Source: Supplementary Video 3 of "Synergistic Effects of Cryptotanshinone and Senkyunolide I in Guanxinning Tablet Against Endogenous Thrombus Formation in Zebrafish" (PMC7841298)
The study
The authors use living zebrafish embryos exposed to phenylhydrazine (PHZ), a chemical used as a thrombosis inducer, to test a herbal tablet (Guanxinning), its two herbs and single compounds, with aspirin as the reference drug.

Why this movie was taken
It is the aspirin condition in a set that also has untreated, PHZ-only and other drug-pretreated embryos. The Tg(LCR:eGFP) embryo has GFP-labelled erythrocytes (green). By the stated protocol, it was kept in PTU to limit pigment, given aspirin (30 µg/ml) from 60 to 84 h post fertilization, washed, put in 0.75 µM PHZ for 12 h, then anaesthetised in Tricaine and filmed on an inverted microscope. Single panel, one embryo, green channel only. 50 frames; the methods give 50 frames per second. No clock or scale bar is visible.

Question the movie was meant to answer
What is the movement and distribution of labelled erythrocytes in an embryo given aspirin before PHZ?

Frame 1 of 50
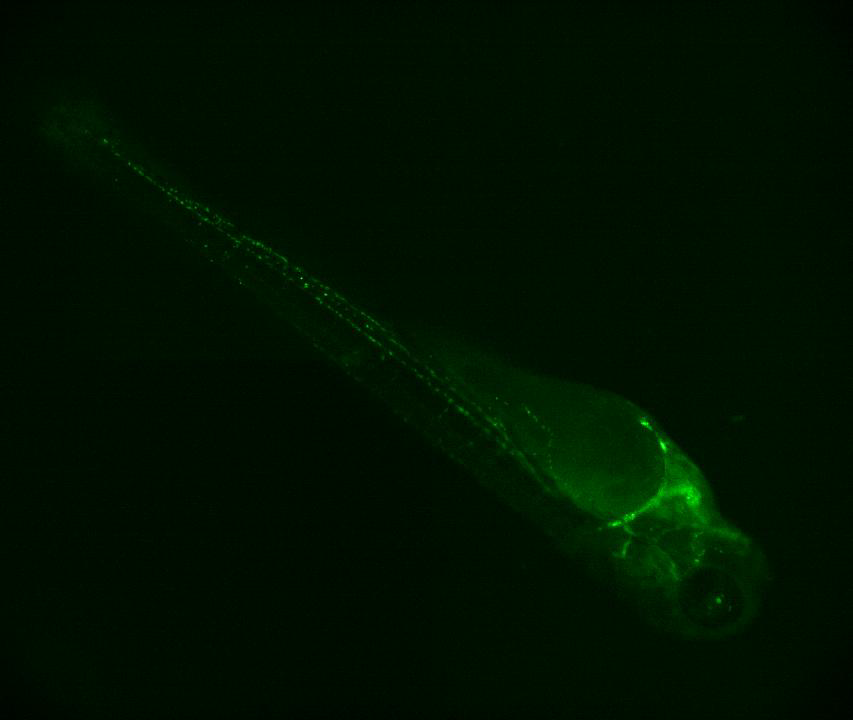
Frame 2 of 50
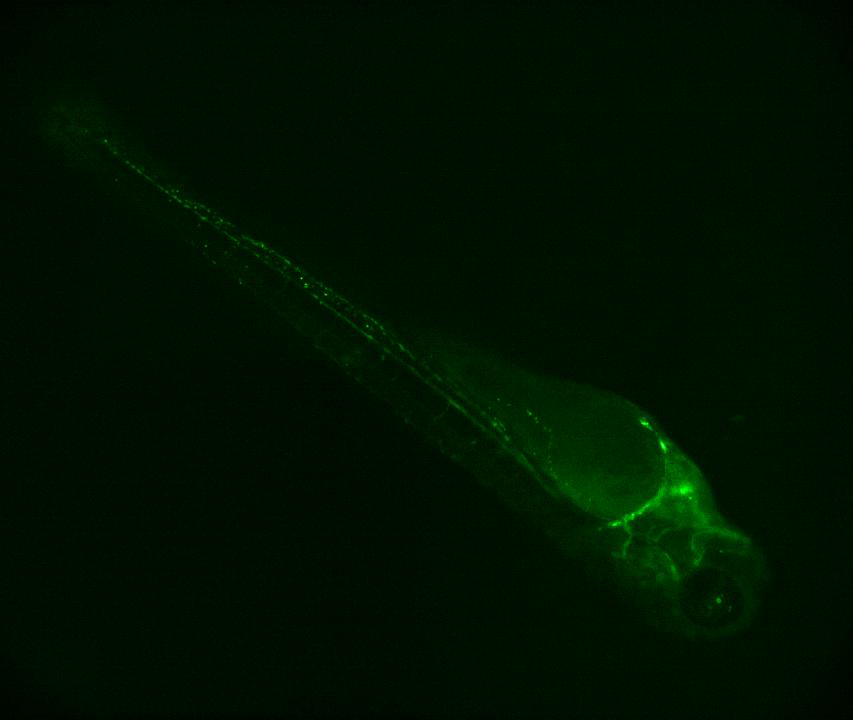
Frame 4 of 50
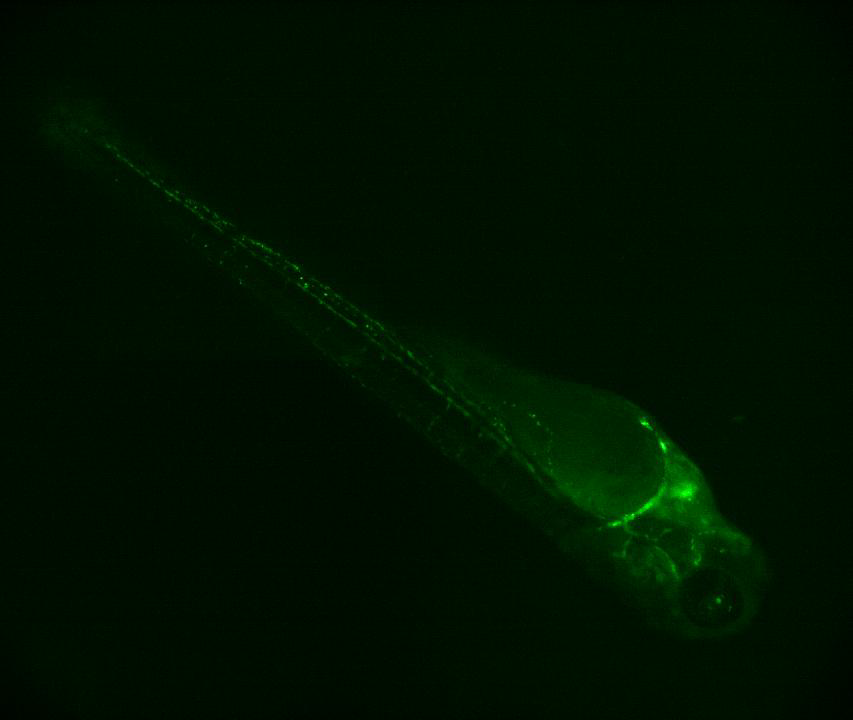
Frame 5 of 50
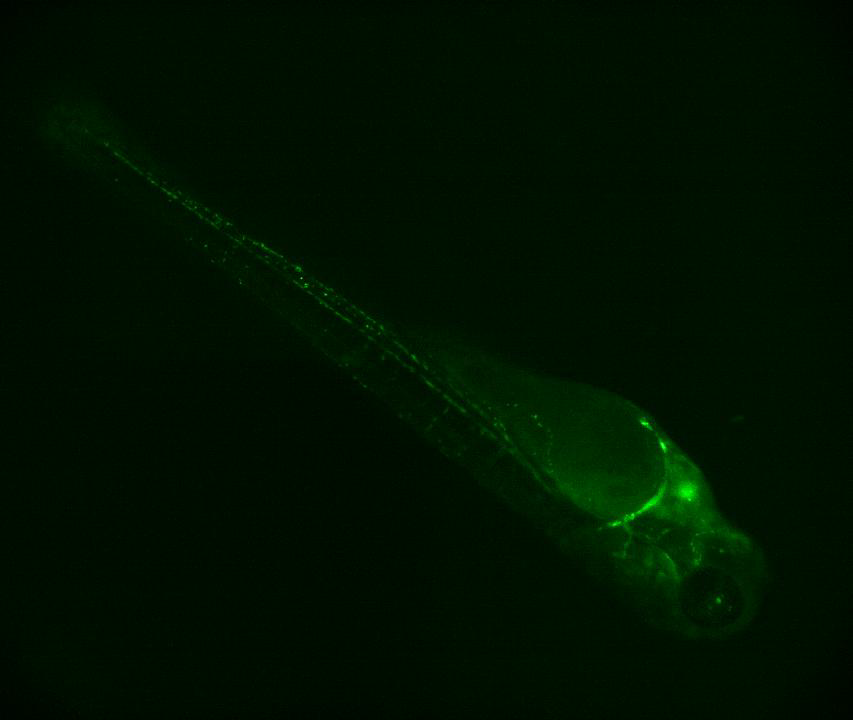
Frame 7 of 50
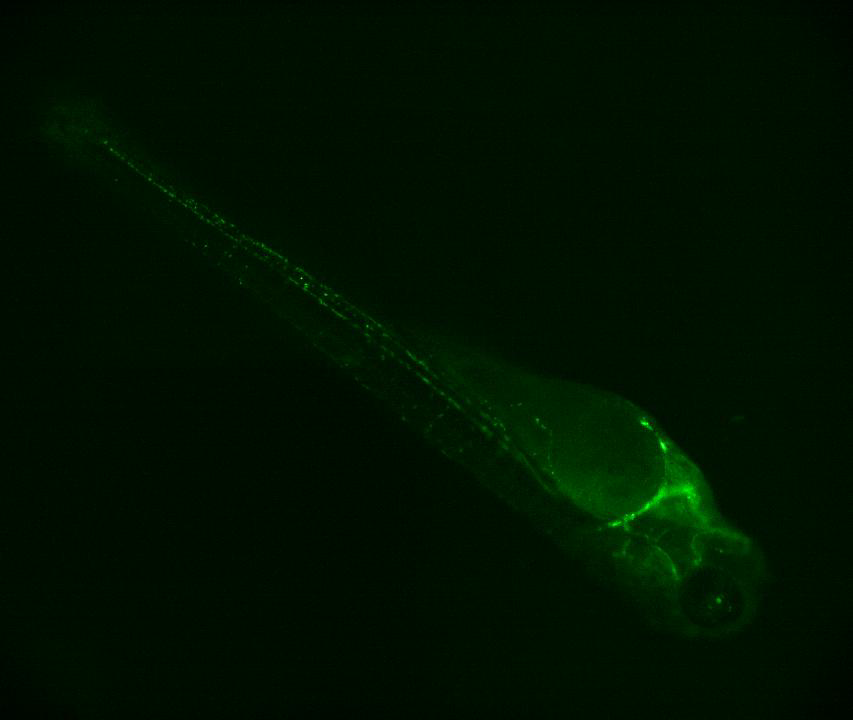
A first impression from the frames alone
Circulating erythrocytes are few enough to resolve singly even while flow is brisk. Seen: trunk tracks break into separate dots in slack phases, and single cells are resolved inside the filled cardiac bend, most clearly around frames 6 and 34. The earlier comparison found denser streams in the untreated movie. Known: PHZ destroys red cells. Inference: aspirin may preserve circulation without preventing haemolysis. Lower blood viscosity from anaemia might itself help keep vessels open. Mosaic or weak GFP expression, or focus, could mimic this.

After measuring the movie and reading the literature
Aspirin fish: blood moves but carries fewer cells
In one aspirin-pretreated fish, blood still moves after a red-cell-damaging chemical but its main artery carries about half the labelled red cells of one untreated fish, in line with the paper's own statement that aspirin did not prevent red-cell loss.

What cannot be settled comes first. There is one fish per condition, no brightfield or haemoglobin stain, and no trustworthy clock. Cause and mechanism are therefore untested in the movie itself.

Phenylhydrazine damages red cells, so an exposed fish can lose flow to clots, lose cells, or both. The first reader saw single erythrocytes in the aspirin fish and inferred that aspirin kept blood moving without saving the cells.

The sparse cells are real in this fish. In slack frames the aorta and vein break into moving dots, while the untreated fish shows nearly unbroken bands. About a third of the aspirin aorta is gap against none of the untreated one, in all four quarters of the traced segment and at three cut-offs. Aortic labelled-cell density is 0.43-0.50 of untreated, near 1 with GXNT, 0.38-0.52 with the two-compound mix and 0.11-0.13 with PHZ only. Smearing the aspirin data by the untreated cells' displacement removes about half to two thirds of the gap contrast but not all of it, and does not change the density ratio. Detected cells are not dimmer, though unlabelled cells remain possible.

Some measurements do not fit. Spots in the intersegmental region are more numerous with PHZ only than with aspirin, opposite to the aorta, and simple peak counts do not separate the conditions. Points at the heart bend in frames 6 and 34 are visible, but densely filled GXNT chambers look granular too. 'Brisk' is not established: cells move about 5 px per frame against 13-15 untreated, and a heart period of 5.6 frames would mean about 9 beats per second at the stated 50 fps. Real intervals are unknown and may differ between movies.

The paper already reports the central inference. It says that aspirin failed to rescue the fall in erythrocytes, and its cytometry gives 5.65% GFP-positive cells in control, 0.70% with PHZ, 1.21% with aspirin and 5.12% with GXNT. Figure 1C already shows dotted aspirin vessels. The movie agrees in direction, with a milder deficit.

The idea that thinner blood itself keeps vessels open is untested, and a keyword search of the paper for viscosity or anaemia found nothing. The one PHZ-only fish had still fewer moving cells yet slow flow and static aggregates. The paper's score counts cells passing a point, so by inference it mixes speed with cell number. The finding is sound but already in print.

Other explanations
1) Motion blur or focus makes untreated look continuous: accounts for part of the contrast (about half to two thirds of the gap difference in the blur test), but not for the density ratio, which blur along the vessel preserves. About 7% as full cause.
2) Weak or mosaic GFP: detected single spots are not dimmer in aspirin (164 vs 142; 192 vs 183 at the highest threshold), though detection favours bright cells; wholly unlabelled cells cannot be excluded without brightfield. About 6%.
3) Cells held in stationary clots, not lysed: large static aggregates are clear in PHZ only, not prominent in the aspirin trunk. About 5% as main cause.
4) Ordinary fish-to-fish variation: cannot be tested at n=1; only the paper's pooled cytometry speaks against it. 
5) Lower viscosity from anaemia keeps vessels open: no test here. PHZ only has still lower aortic density (0.11-0.13) yet slow flow and aggregates, so low cell number alone was not sufficient in that fish. About 5%.

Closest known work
PMC7841298 (source, opened): nearest; same line, drug and dose, and reports that aspirin restored flow but not erythrocyte number. Left as new here: only an in-vessel density ratio in one fish, and the note that frame timing is doubtful. 
PMC7164150 (opened, passages): PHZ 1.5 µM with aspirin 25 µg/ml, o-dianisidine heart staining and caudal aggregation, read as antithrombotic; the passages read do not count erythrocytes. 
PMC12298986 (opened by keyword, no match; otherwise abstract only): PHZ zebrafish thrombosis. 
PMC6599434, PMC3197495 (openings only, not opened): PHZ toxicity in zebrafish; erythrocyte death from another compound.

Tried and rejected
Heart-bend dots as a density measure: rejected, dense GXNT chambers look granular too. Peak counts per length: rejected, crowded vessels merge peaks and the counts do not separate conditions. Intersegmental spot number as a density measure: does not follow the aortic order (PHZ above aspirin); band position, view and stalled cells differ between fish, so it was used only for calibrating brightness. Absolute speed comparison: rejected, heart periods do not fit 50 fps. Aorta-crossing counts per beat: not run, for the same timing reason. Literature searches for low haematocrit protecting zebrafish from PHZ thrombosis found no direct match.

